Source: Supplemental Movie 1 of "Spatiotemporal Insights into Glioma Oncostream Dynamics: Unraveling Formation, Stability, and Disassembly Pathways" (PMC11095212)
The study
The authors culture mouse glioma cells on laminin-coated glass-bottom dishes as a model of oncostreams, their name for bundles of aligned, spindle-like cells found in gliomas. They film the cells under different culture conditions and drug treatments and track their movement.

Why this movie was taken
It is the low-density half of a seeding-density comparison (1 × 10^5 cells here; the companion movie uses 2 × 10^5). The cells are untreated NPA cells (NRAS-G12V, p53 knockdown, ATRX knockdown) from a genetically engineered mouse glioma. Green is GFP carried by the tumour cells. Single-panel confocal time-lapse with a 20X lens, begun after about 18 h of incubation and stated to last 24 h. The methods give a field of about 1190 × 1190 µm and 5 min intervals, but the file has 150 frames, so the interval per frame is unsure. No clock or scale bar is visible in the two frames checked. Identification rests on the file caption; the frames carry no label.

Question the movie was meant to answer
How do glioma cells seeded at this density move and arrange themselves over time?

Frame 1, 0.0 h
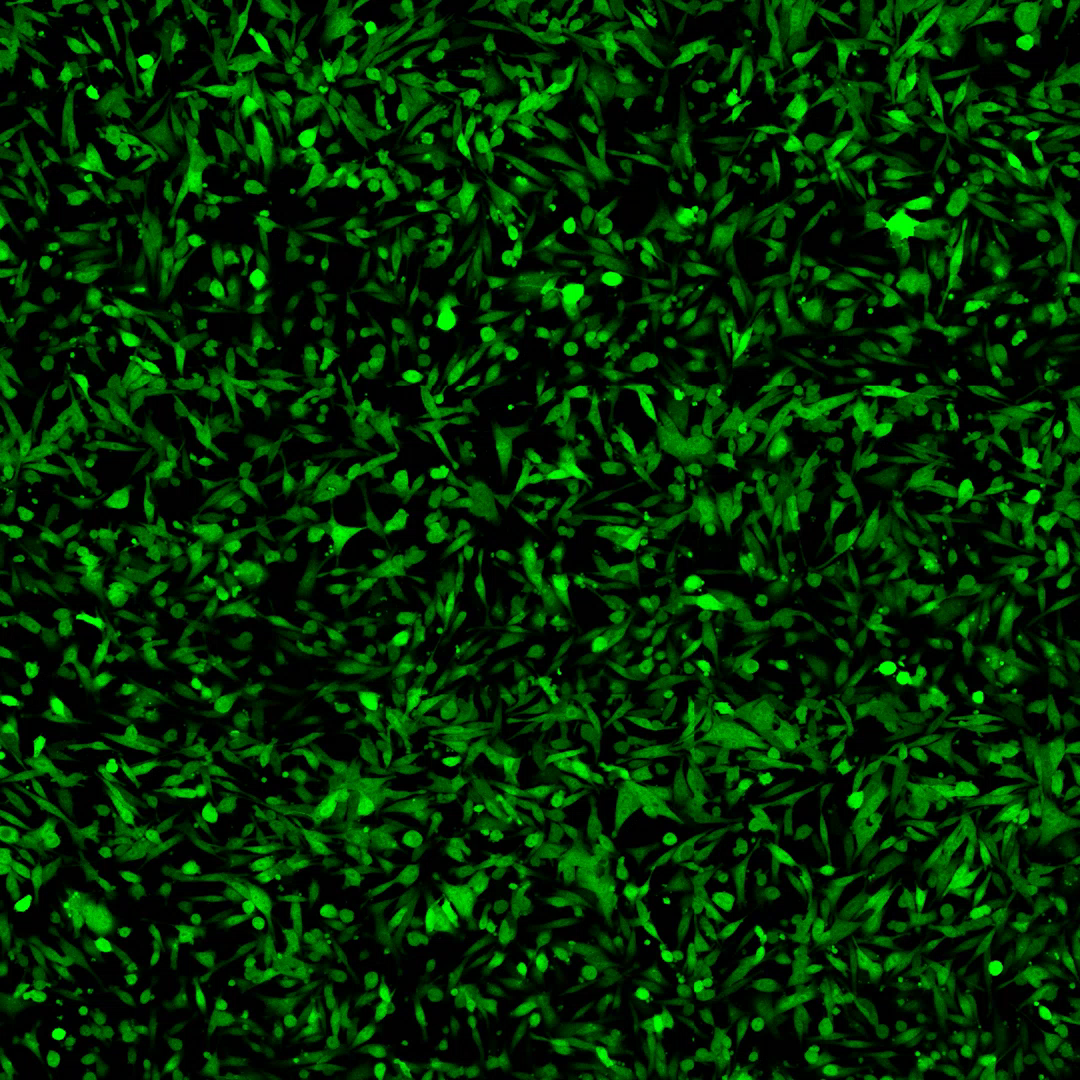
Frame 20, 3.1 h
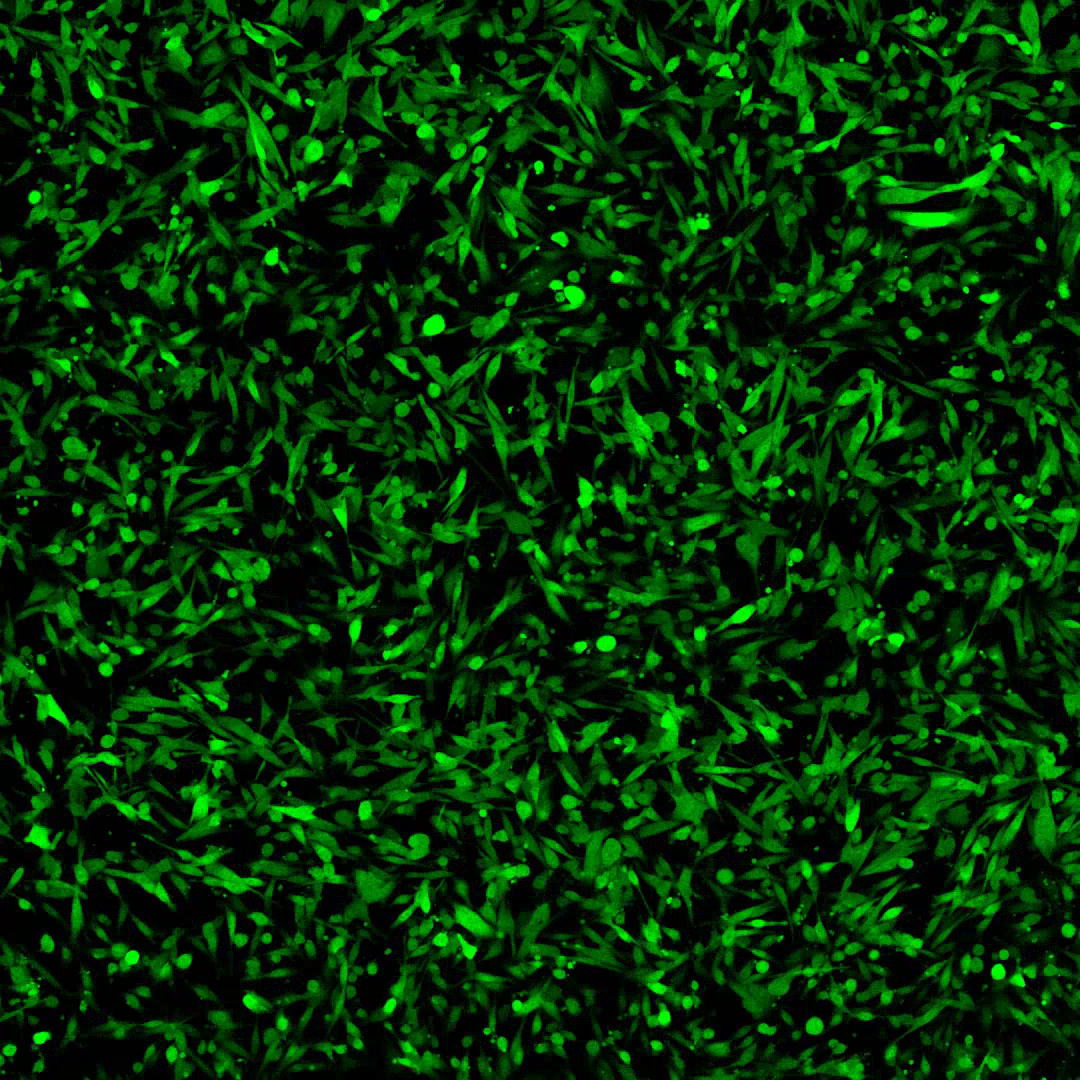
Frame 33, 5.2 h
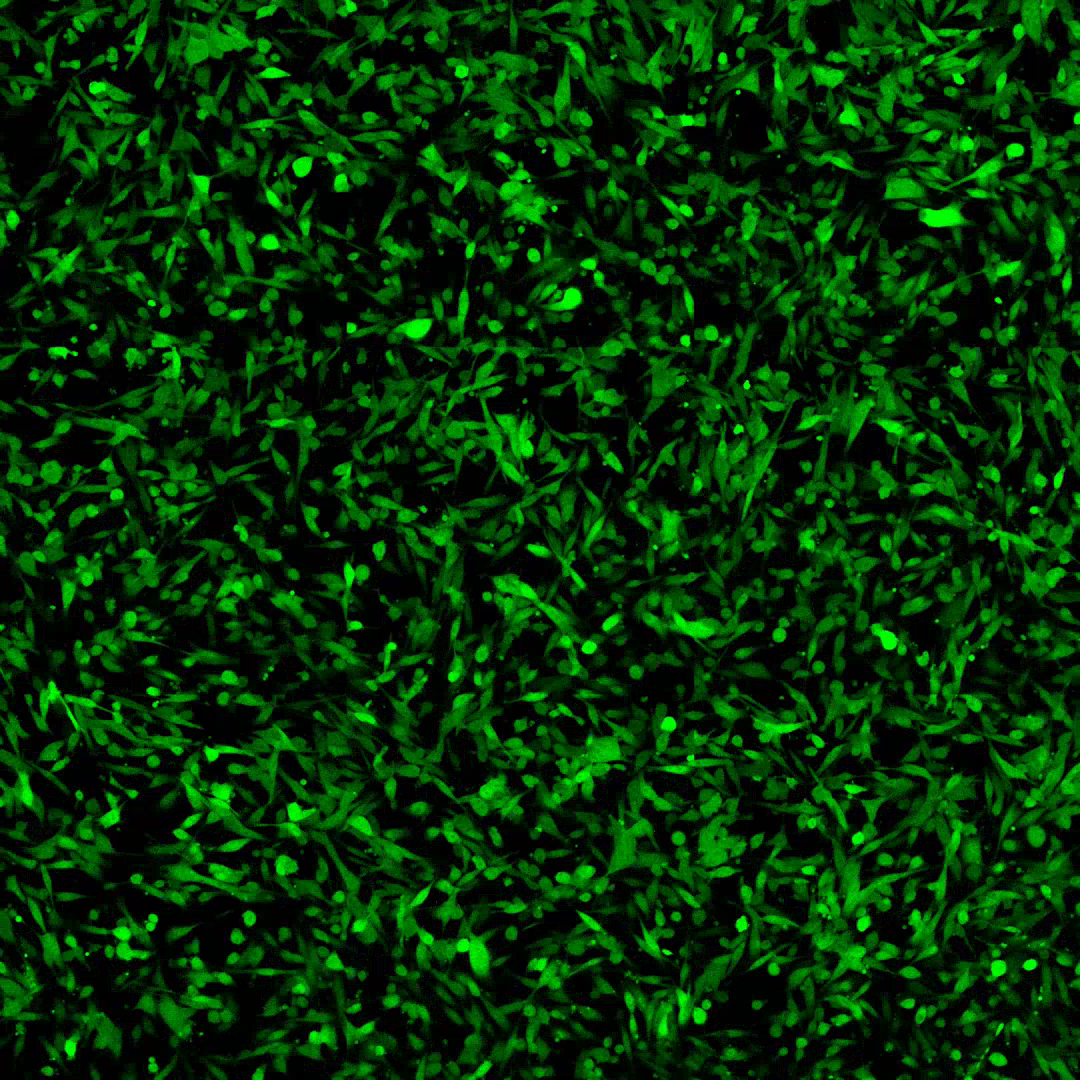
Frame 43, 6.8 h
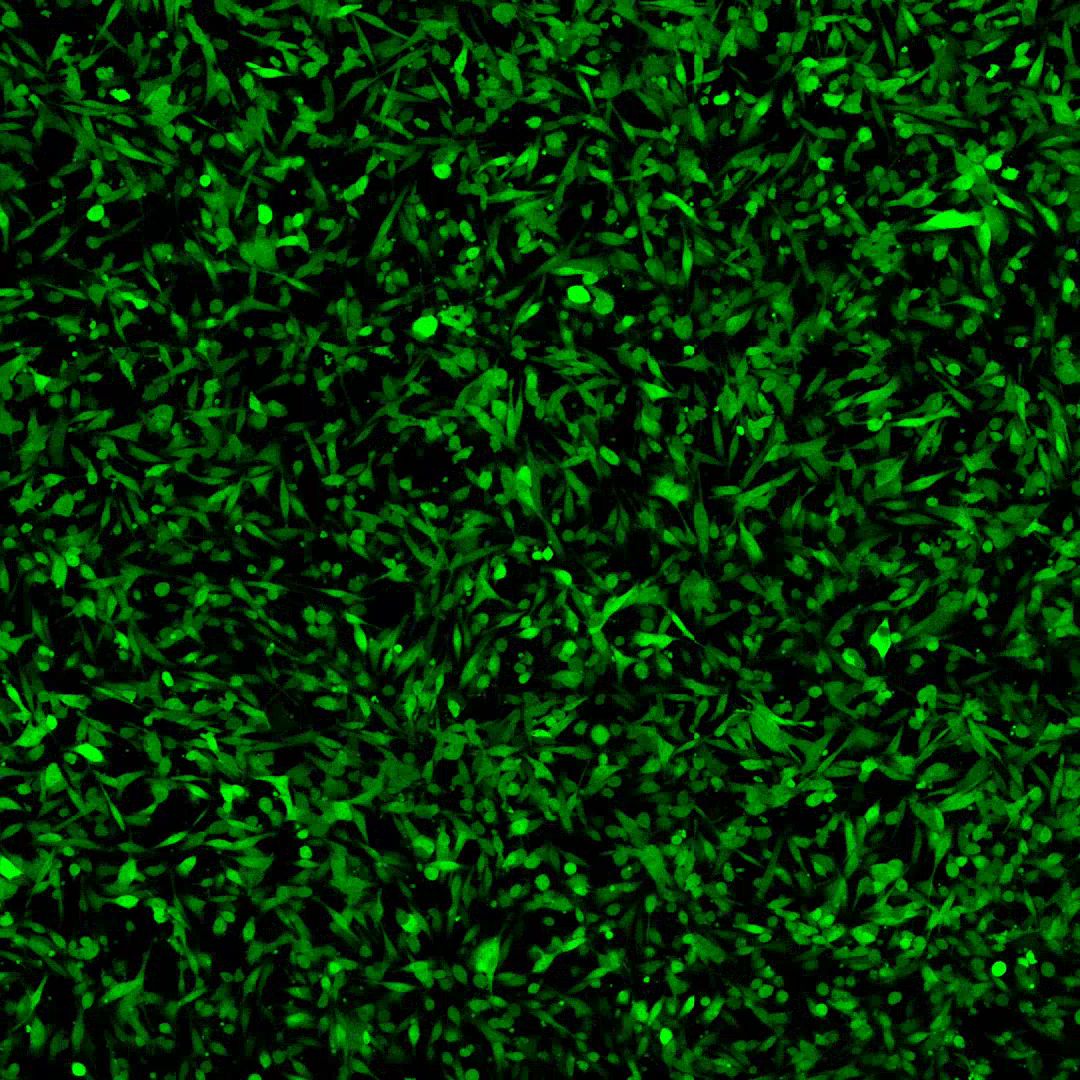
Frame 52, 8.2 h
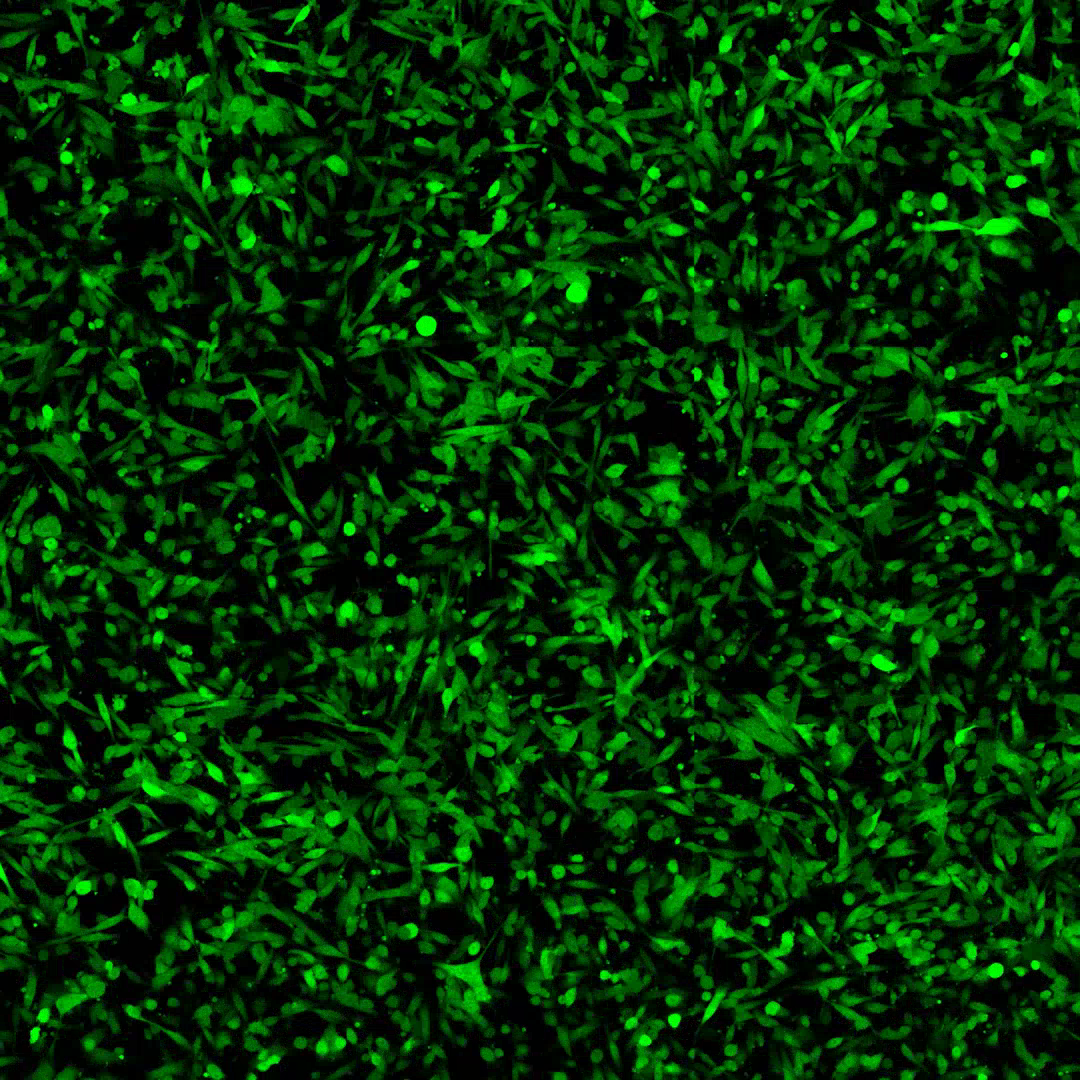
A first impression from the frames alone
Cover rises but shared orientation does not: crowding at a given moment does not set stream formation. Seen: the cells fill space through the day (earlier measurement: GFP-positive cover about 41% to 58%, gaps halved), yet order over about 100 µm ends below its starting level (0.29 to 0.23) and no continuous stream appears. The companion culture started at only about 44% cover, below this culture's final cover, and built streams (0.33 to 0.55). Known: crowding favours parallel packing of elongated cells. Inference: GFP cover is probably not the control variable. True cell number, history since seeding, deposited matrix, motility noise or initial order may decide whether contacts lock in. Each condition is one field.

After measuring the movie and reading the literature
Sparse glioma culture crowds without lining up
In one film, sparsely seeded brain tumour cells fill space all day without lining up, but they barely reach the crowding at which two other filmed cultures began to line up, so whether crowding alone decides it stays open.

The tests that would settle this, longer filming of the low-density culture, nuclear counts and replicate fields, cannot be run here. There is one low-density field.

What is seen: the glioma cells fill space without agreeing on a direction. Cover rises at all seven thresholds tried, for example from 42% to 60% at the strictest. Order over about 100 µm falls by 0.04 early and then stays flat. Segmented cells confirm that order is weak, though not the small fall. The same measurement finds streams in both stream-forming movies, so failure to detect them is not the reason.

The first reader then compares this culture's final cover with the high-density culture's starting cover. That comparison is misplaced: the high-density culture does not order at its starting cover. It stays flat for about 57 frames, and its many dim cells make strict thresholds understate its cover. With cover scaled to brightness, the low-density culture never reaches the high-density culture's onset cover in 11 of 16 comparisons and in the rest reaches it only in the last 20 frames. So the film mostly ends before the informative range. That is my preferred, ordinary explanation.

Several measurements go against it. Relative to Movie 3, the low-density culture does reach onset cover in 11 of 16 comparisons, at frames 106-145. At matched cover its order, and its change in order, are lower in 8 of 8 comparisons, though part of that difference exists from the first frame. In the 8 to 11 tiles that stayed crowded for 42 frames, order rose by 0.02-0.03, with intervals that include zero and exclude the 0.135-0.16 seen in comparable tiles of Movies 2 and 3. These tiles are few and lie in sparser surroundings. Movies 2 and 3 do not follow one curve of order against cover at most settings either. Cover alone therefore does not fix the level of order in these three fields; whether it fixes the onset is open.

The cause of any lag is untested. Rounder cells are plausible, but Movie 3 starts rounder still and orders. Motility is less convincing, since the high-density culture starts at least as mobile and slows while ordering.

The paper reports no streams at low density but does not plot cover or order over time. Fibroblast work already shows alignment at confluence, earlier confluence with more seeded cells, and weaker alignment of rounder cells at equal density; the group's model gives roles to density, elongation and initial state. What remains is an inconclusive glioma example of a known kind.

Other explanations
(1) First reader's reading, that current cover does not decide and history, matrix or initial order does (about 30% as the dominant account). For: the 8 of 8 matched-cover differences and the crowded-tile test above. Against: the quoted comparison uses Movie 2's starting cover, about 57 frames before Movie 2 starts to order; much of the Movie 2 difference is present at frame 1; Movie 1 hardly samples the decisive range.
(2) Cell shape (probable contributor, not exclusive). For: Movie 1 is rounder than Movie 2 from frame 1 and diverges. Against: Movie 3 starts rounder (1.48) and orders; cause and effect not separated.
(3) Motility noise (about 10% as dominant). For: the paper's 34.76 against 11.57 µm/h. Against: Movie 2 starts at least as mobile (3.2-5.0 against 1.4-2.2 px/frame, frames 1-25) and slows as it orders. Matching succeeds for only 65-90% of spots early, and chance matches 23-42%, so this is weak.
(4) Cover hides a true number difference (about 5% as dominant, untested). Segmented objects at frame 1: 1813 against 1752, but at stricter blob cut-offs Movie 1 has more (1804 against 1056). Counts depend on contrast and undercount dim overlapping cells in Movie 2.
(5) Artefact: rejected as the reason streams are absent, since the same measurement finds them in 2 of 2 stream-forming movies. Threshold choice does change the cover comparison.

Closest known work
Nearest, PMC7719137 (opened by passages): fibroblasts seeded sparsely migrate randomly, reach confluence, then align; more starting cells reach confluence earlier; rounder cells on collagen have shorter-range alignment at unchanged density and single-cell motility. Same: timing set by seeding, alignment at confluence, and alignment differing at equal density because of shape. Differs: other cell type and substrate; not a cover-matched comparison of time courses.
PMC7244185 (opened by passages): the group's glioma model; density and elongation favour streams, and at low cell number in 3D the outcome depends on initial conditions. Differs: simulation with fixed cell number.
PMC11459176 and PMC9232499 (abstracts only): friction and motility in near-confluent order; oncostreams in tumours.
PMC11095212 is the source. Left as new: only the cover-matched comparison in these three glioma fields, which is inconclusive.

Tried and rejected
Full collapse of order on cover: not found. Movies 2 and 3 nearly overlap in the middle range at normalised cuts 0.1 and 0.2 (0.41 and 0.40 at cover 0.82), but diverge later (0.64 and 0.56 at 0.91) and strongly at 0.45 (0.68 and 0.50 at 0.76); at fixed >40 they also separate (0.59 and 0.40 at cover 0.59). My earlier statement that they follow one curve is withdrawn.
Local cover against local order at a given time: no relation in Movies 1 and 2 (-0.03 to 0.09), moderate in Movie 3 (0.40-0.63).
Pre-onset dip in Movie 2: not significant (-0.011, -0.038 to 0.015).
Object counts as proof of equal cell number: not accepted. Speeds in µm/h: not relied on. Movies 8 and 14 as onset tests: already dense.

